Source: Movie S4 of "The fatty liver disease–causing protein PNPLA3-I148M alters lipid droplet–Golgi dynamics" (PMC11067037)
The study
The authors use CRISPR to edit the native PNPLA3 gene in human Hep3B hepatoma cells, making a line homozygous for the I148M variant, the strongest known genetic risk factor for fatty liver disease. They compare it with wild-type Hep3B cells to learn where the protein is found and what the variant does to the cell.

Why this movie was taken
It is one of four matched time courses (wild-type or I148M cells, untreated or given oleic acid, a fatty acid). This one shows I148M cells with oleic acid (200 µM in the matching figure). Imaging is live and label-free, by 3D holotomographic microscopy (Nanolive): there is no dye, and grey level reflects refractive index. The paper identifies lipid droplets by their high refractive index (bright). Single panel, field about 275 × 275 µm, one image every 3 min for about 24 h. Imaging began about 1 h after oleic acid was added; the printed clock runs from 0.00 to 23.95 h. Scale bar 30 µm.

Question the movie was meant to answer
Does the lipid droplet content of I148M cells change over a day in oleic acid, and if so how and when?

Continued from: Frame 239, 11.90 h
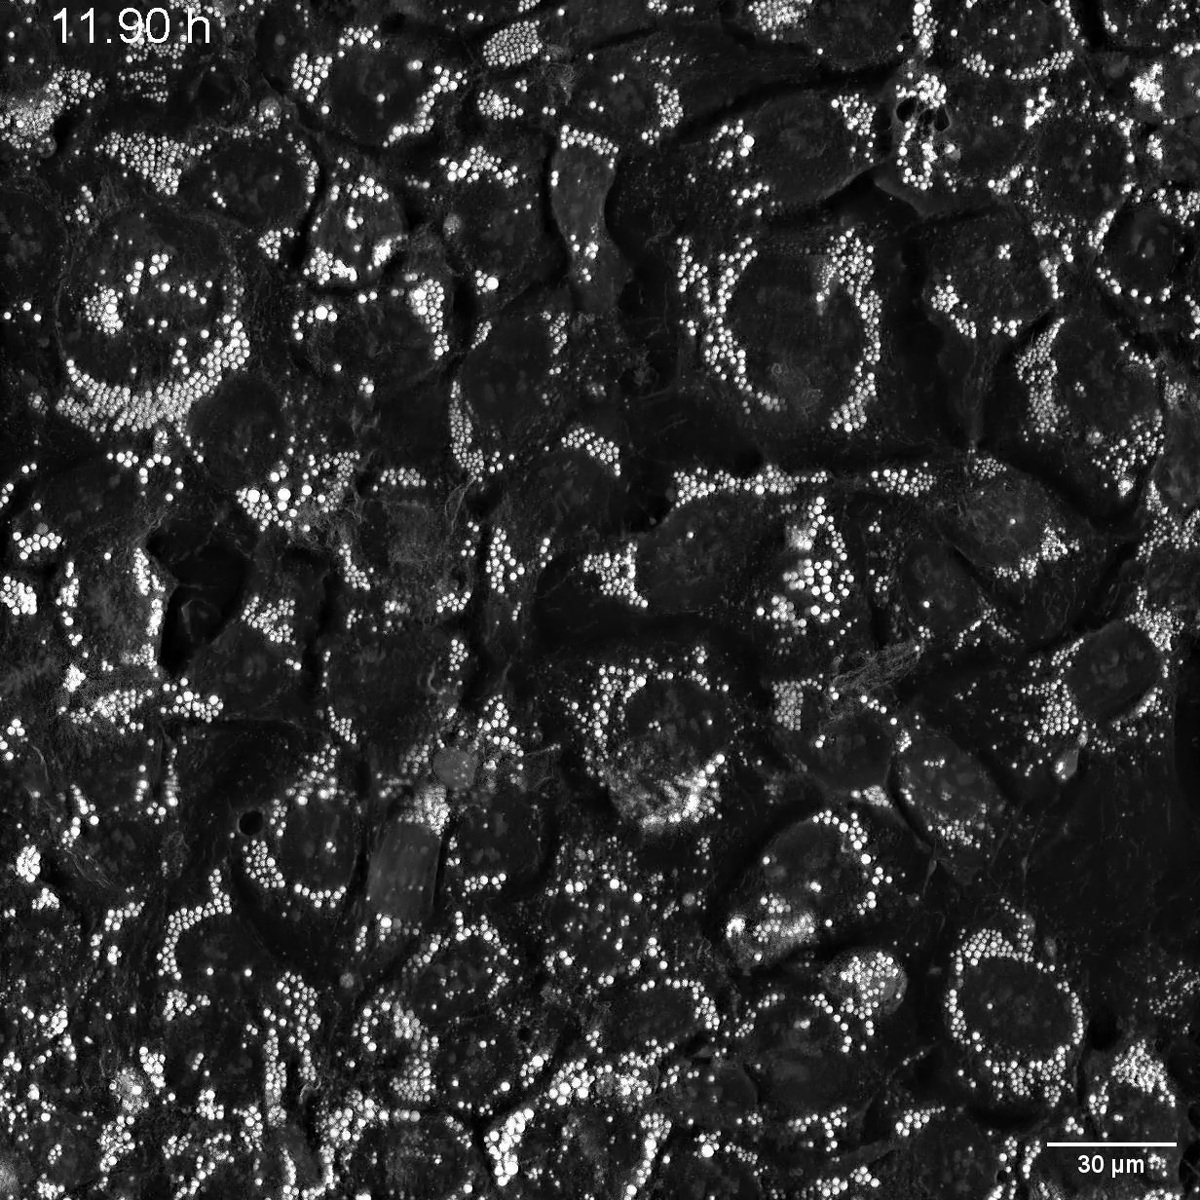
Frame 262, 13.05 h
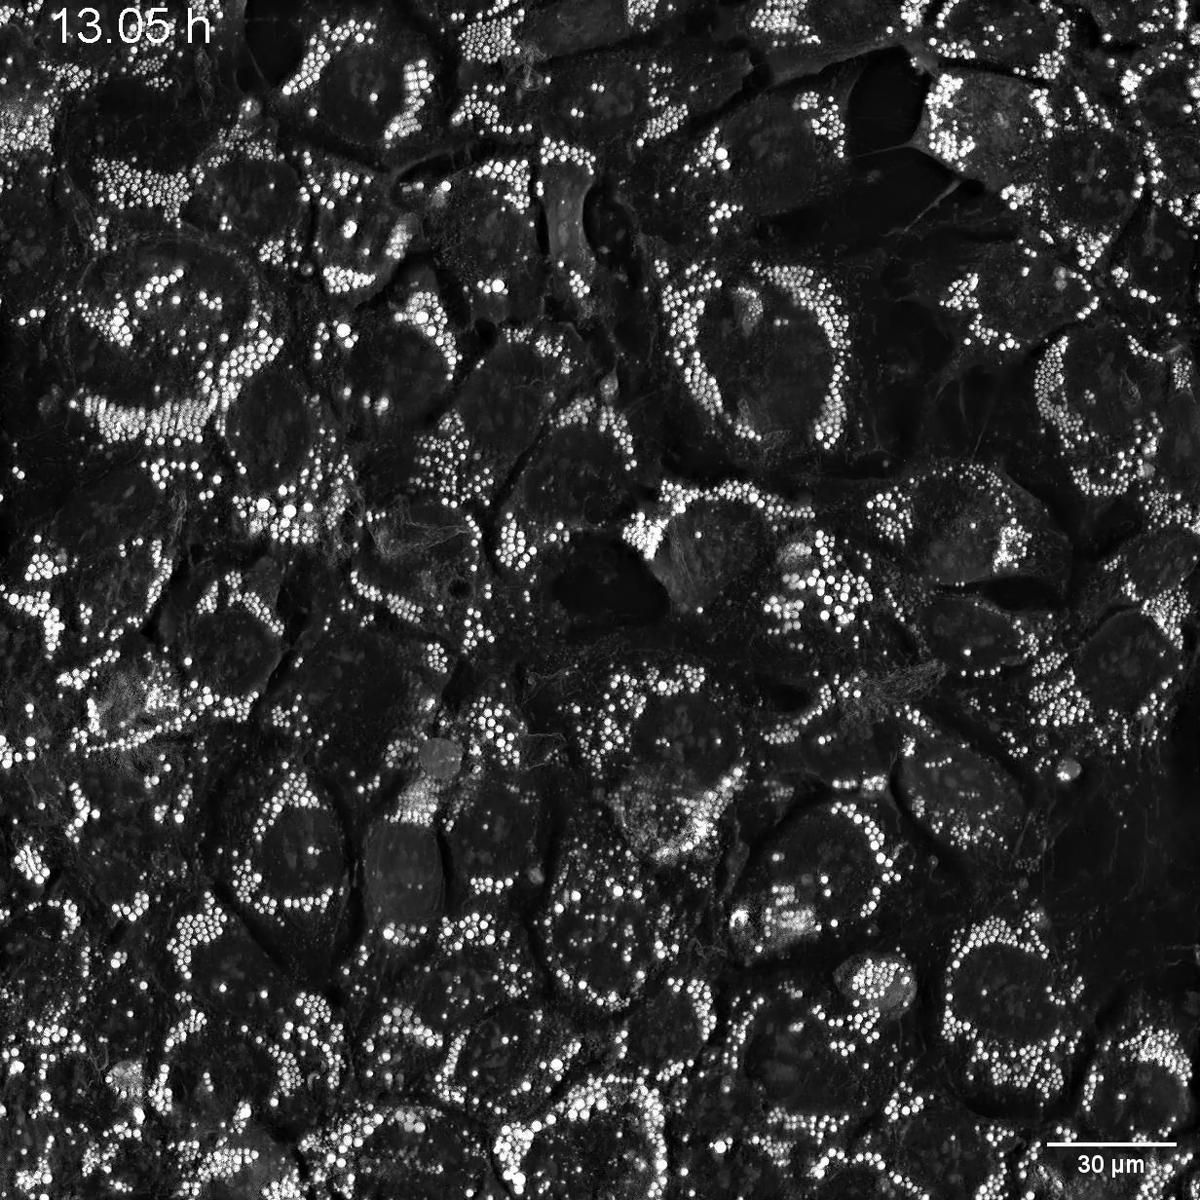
An I148M cell divides and splits its fat between two daughters. The droplet-lined cell body beside the gap at left draws in its sides and narrows into a dense strap by about 12.25 h. It pinches in the middle between 12.30 and 12.35 h, and by 12.40 h it is two similar rounded bodies, which stay joined by a thin strand for about 0.2 h. Each keeps droplets along its borders, and both respread by about 12.85 h, closing the gap. A fast central cleavage into equal halves with an intercellular bridge fits cytokinesis by an actomyosin ring, although no chromosomes are resolved.

New gaps open beside a central cell and at upper right, where a droplet-rich cell draws in its margins from about 12.8 h. Its brightness partly reflects thicker cytoplasm. The vacuoles at upper right are no longer visible.

The upper-left crescent flattens, probably as the neighbour below presses in, while the large cell right of centre packs its droplets into two perinuclear arcs and the lower-right ring loosens. Outlines stay separate, so fusion remains minor. Across the field droplet area still creeps up, by about 4%, so reshaping does not mean that storage has stopped.

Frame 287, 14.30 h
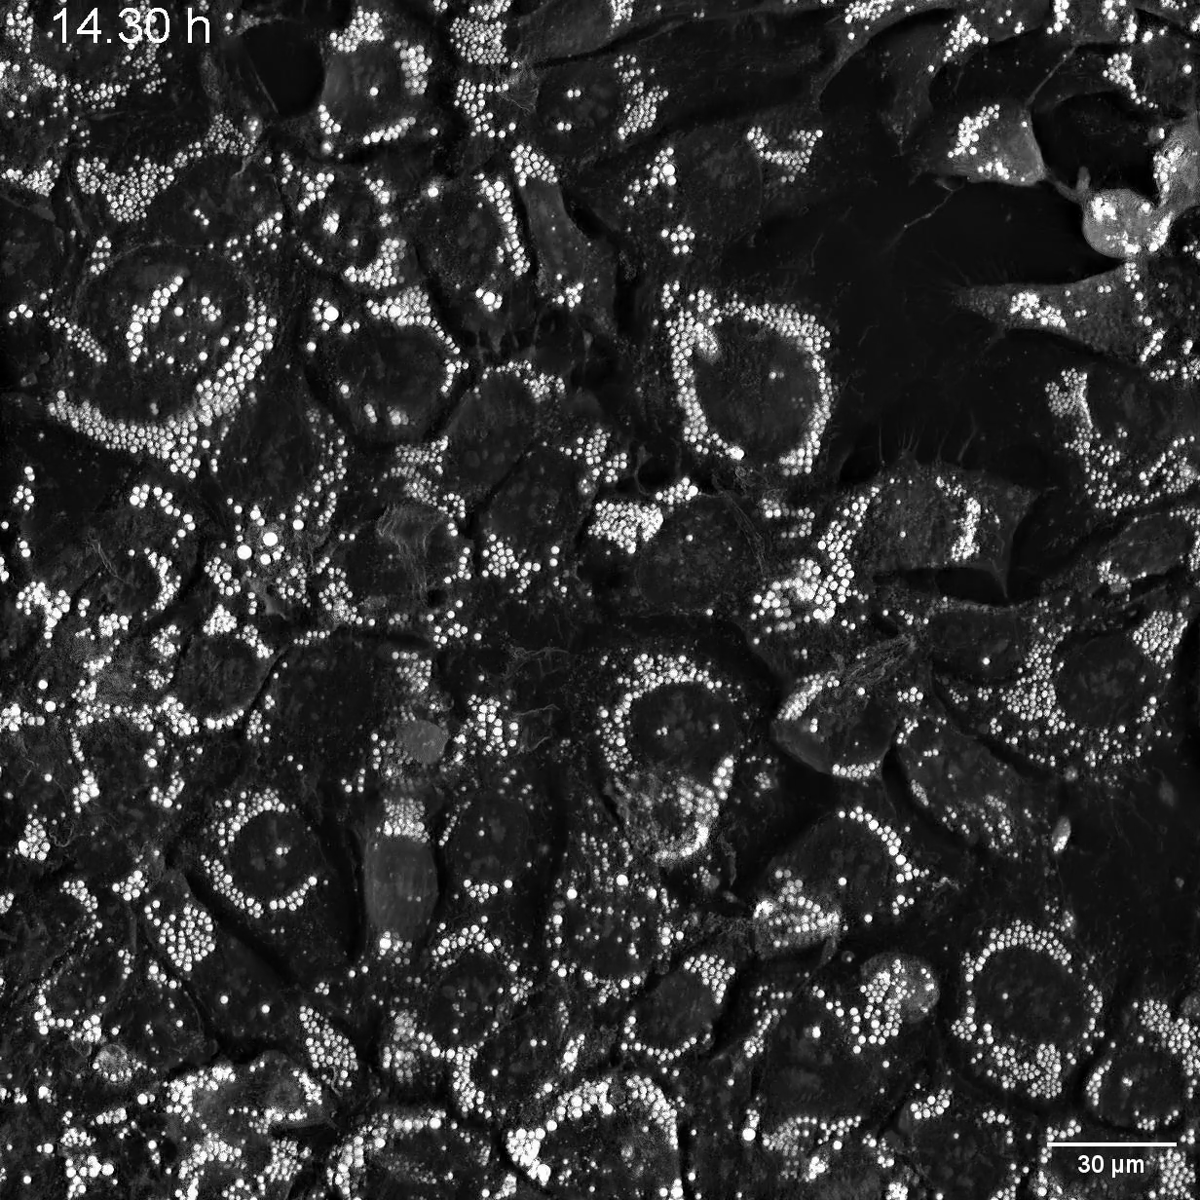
Two I148M cells at upper right divide in turn, each splitting its packed droplets between daughters. The droplet-rich cell bordering the earlier gap rounds up by about 13.35 h, with droplets capping a hazy central band that is probably the chromosome plate. It elongates at 13.65 h and cleaves by 13.70–13.75 h into two bodies joined by a thin bridge; the one facing the gap then respreads into a wedge. As it does so, its neighbour loses its nuclear outline, draws in and is spherical by 14.15 h. That cell stretches at 14.25 h and is cleaved by 14.30 h. Cleavage takes only a few minutes in both, as expected of an actomyosin ring. Thin strands left behind are probably retraction fibres. The cell below stretches into a tapered shape beside the widening space, which these rounding cells have largely made.

Elsewhere the central gap closes by about 13.70 h, as cells respread, and the droplet arc beside it condenses into a tight clump. The large cell right of centre joins its two arcs into a nearly closed perinuclear ring again, and the lower-right ring also re-forms, so these patterns are reversible. Droplets remain separate. Field-wide content shows no clear change over this interval, though rounded cells stack their droplets and hide some of them.

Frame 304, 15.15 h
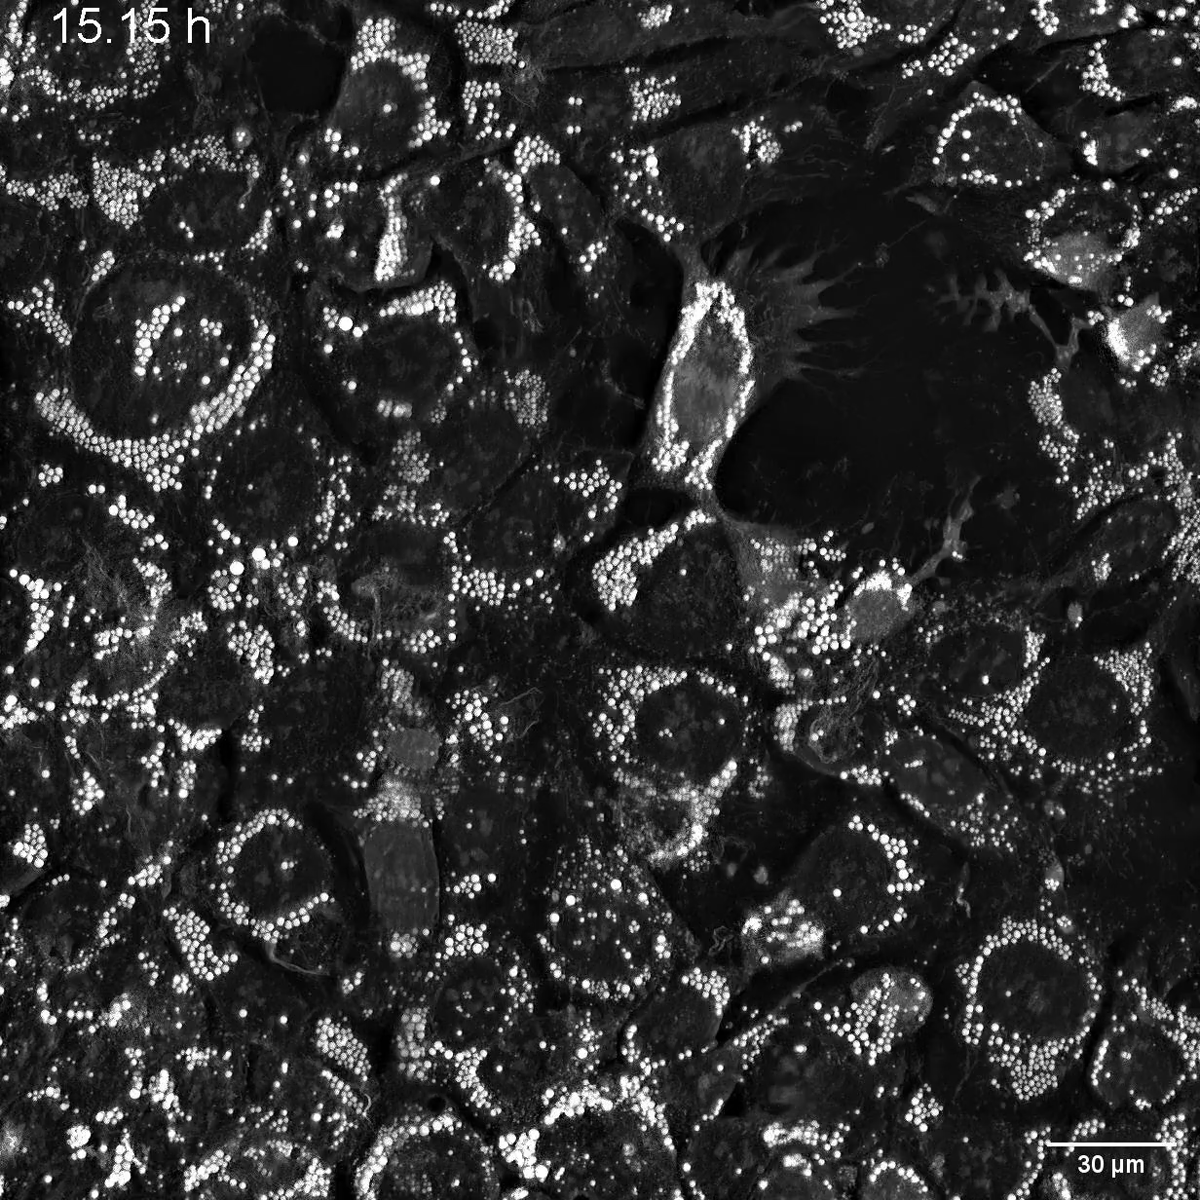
Two more I148M cells beside the widening gap round up and divide, sharing their fat stores. The tapered cell at upper right rounds by about 14.45 h and splits between 14.80 and 14.90 h. The spread cell on the gap's lower edge retracts from about 14.35 h, is round by 14.60 h and is cleaved by 14.90–15.00 h. In both, droplets border each daughter. Rounding, then splitting within about half an hour, fits mitosis, though chromosomes are hard to resolve here. Both leave branched, tethered remnants where adhesions held. The daughters of the pair that split by 14.30 h respread by about 14.70 h, with droplets scattered through the flattening cytoplasm.

The large ring-bearing cell keeps its shape until about 14.75 h, then narrows quickly, leaving a fan of retraction fibres. It is probably beginning to round for mitosis like its neighbours, although contraction alone is possible at this stage. The narrowing squeezes its droplet ring, so the brighter look reflects packing and thickness rather than new triglyceride. Elsewhere, as in the upper-left crescent, droplet stores hold steady.

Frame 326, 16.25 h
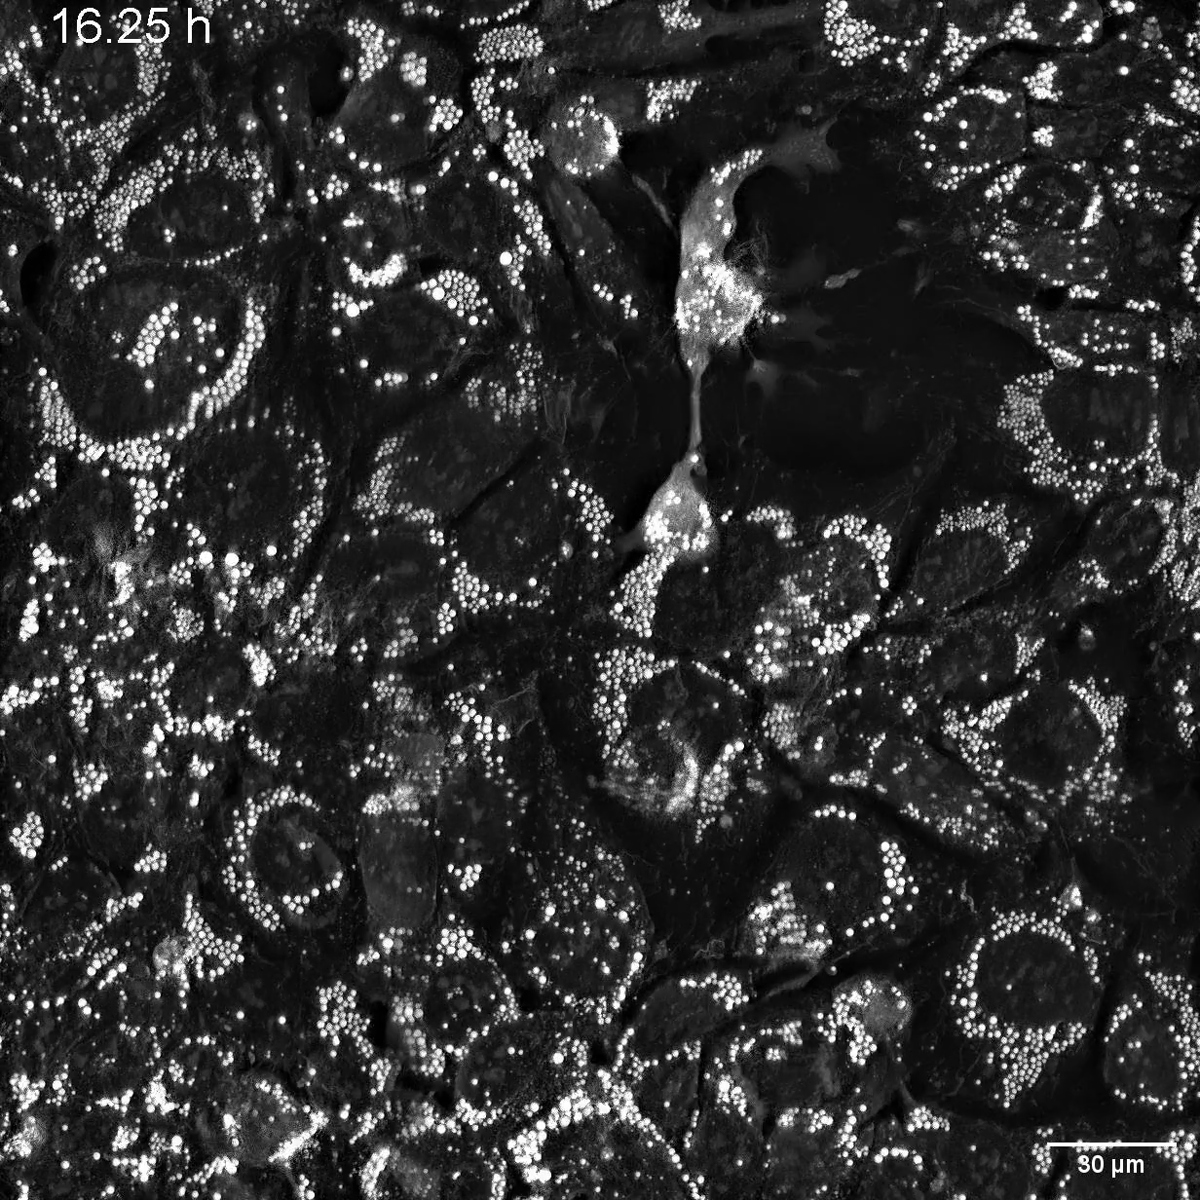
The large ring-bearing I148M cell divides. It pulls off its retraction fibres, is nearly spherical by 15.70 h and still round at 15.90 h. By 16.05 h it is pinched in two, and by 16.25 h the daughters have moved apart along a thin strand, probably the intercellular bridge. The cleavage is fast, probably an actomyosin ring, and both daughters carry droplets.

The cell above it follows the same course: it detaches to a wedge by 15.70 h, shows a faint streak that is probably its chromosome plate, and is cleaved into two droplet-bearing bodies by 16.00–16.05 h. Meanwhile the pair that split earlier on the gap's lower edge has flattened, as daughters do on leaving mitosis. Much of the gap's widening therefore reflects neighbouring cells rounding for mitosis.

Division shares out stored fat, lowering content per cell without lipolysis. Elsewhere, perinuclear rings and the upper-left crescent persist. Droplet area across the field rises by about 5%, part of which may be droplets coming back into view as the earlier daughters flatten.

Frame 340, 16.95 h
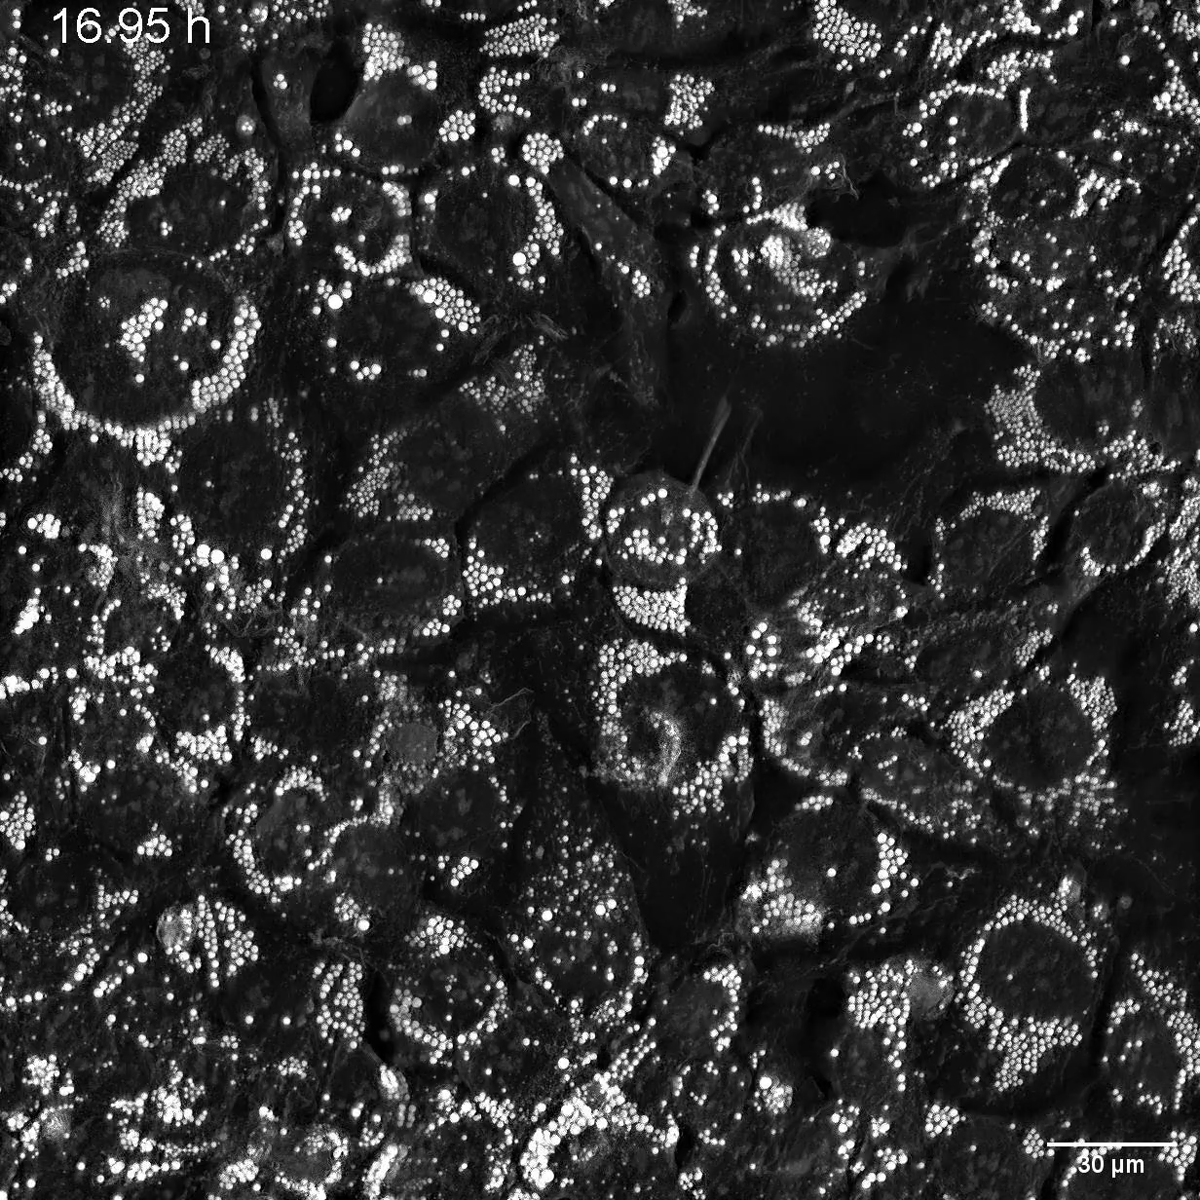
The divided I148M cells are leaving mitosis: they respread into the gap and take their fat with them. The two daughters of the ring-bearing cell begin flattening by 16.35 h. The upper one spreads fastest, its compact mass opening by 16.50 h into a broad cell whose droplets are again separately visible. The lower one broadens, with droplets around its nuclear region. Because the bright haze fades as the cells thin while the droplets persist, this is a change of thickness rather than lipolysis.

Their bridge narrows to a straight strand, and by 16.95 h only a shortened stub with a free tip remains on the lower daughter. Abscission probably cut it nearer the upper daughter, though mechanical breakage, or part of it leaving the imaged plane, is possible.

The round body at upper left of the gap also flattens, and the cell above the upper daughter spreads, as expected after the second division. Another gap, at lower right, opens by 16.50 h and has largely closed by 16.95 h. Droplet area and number across the field rise by about 6% in these 0.7 h. That is too fast to be new triglyceride alone, so part of it is probably stacked droplets reappearing as cells flatten.

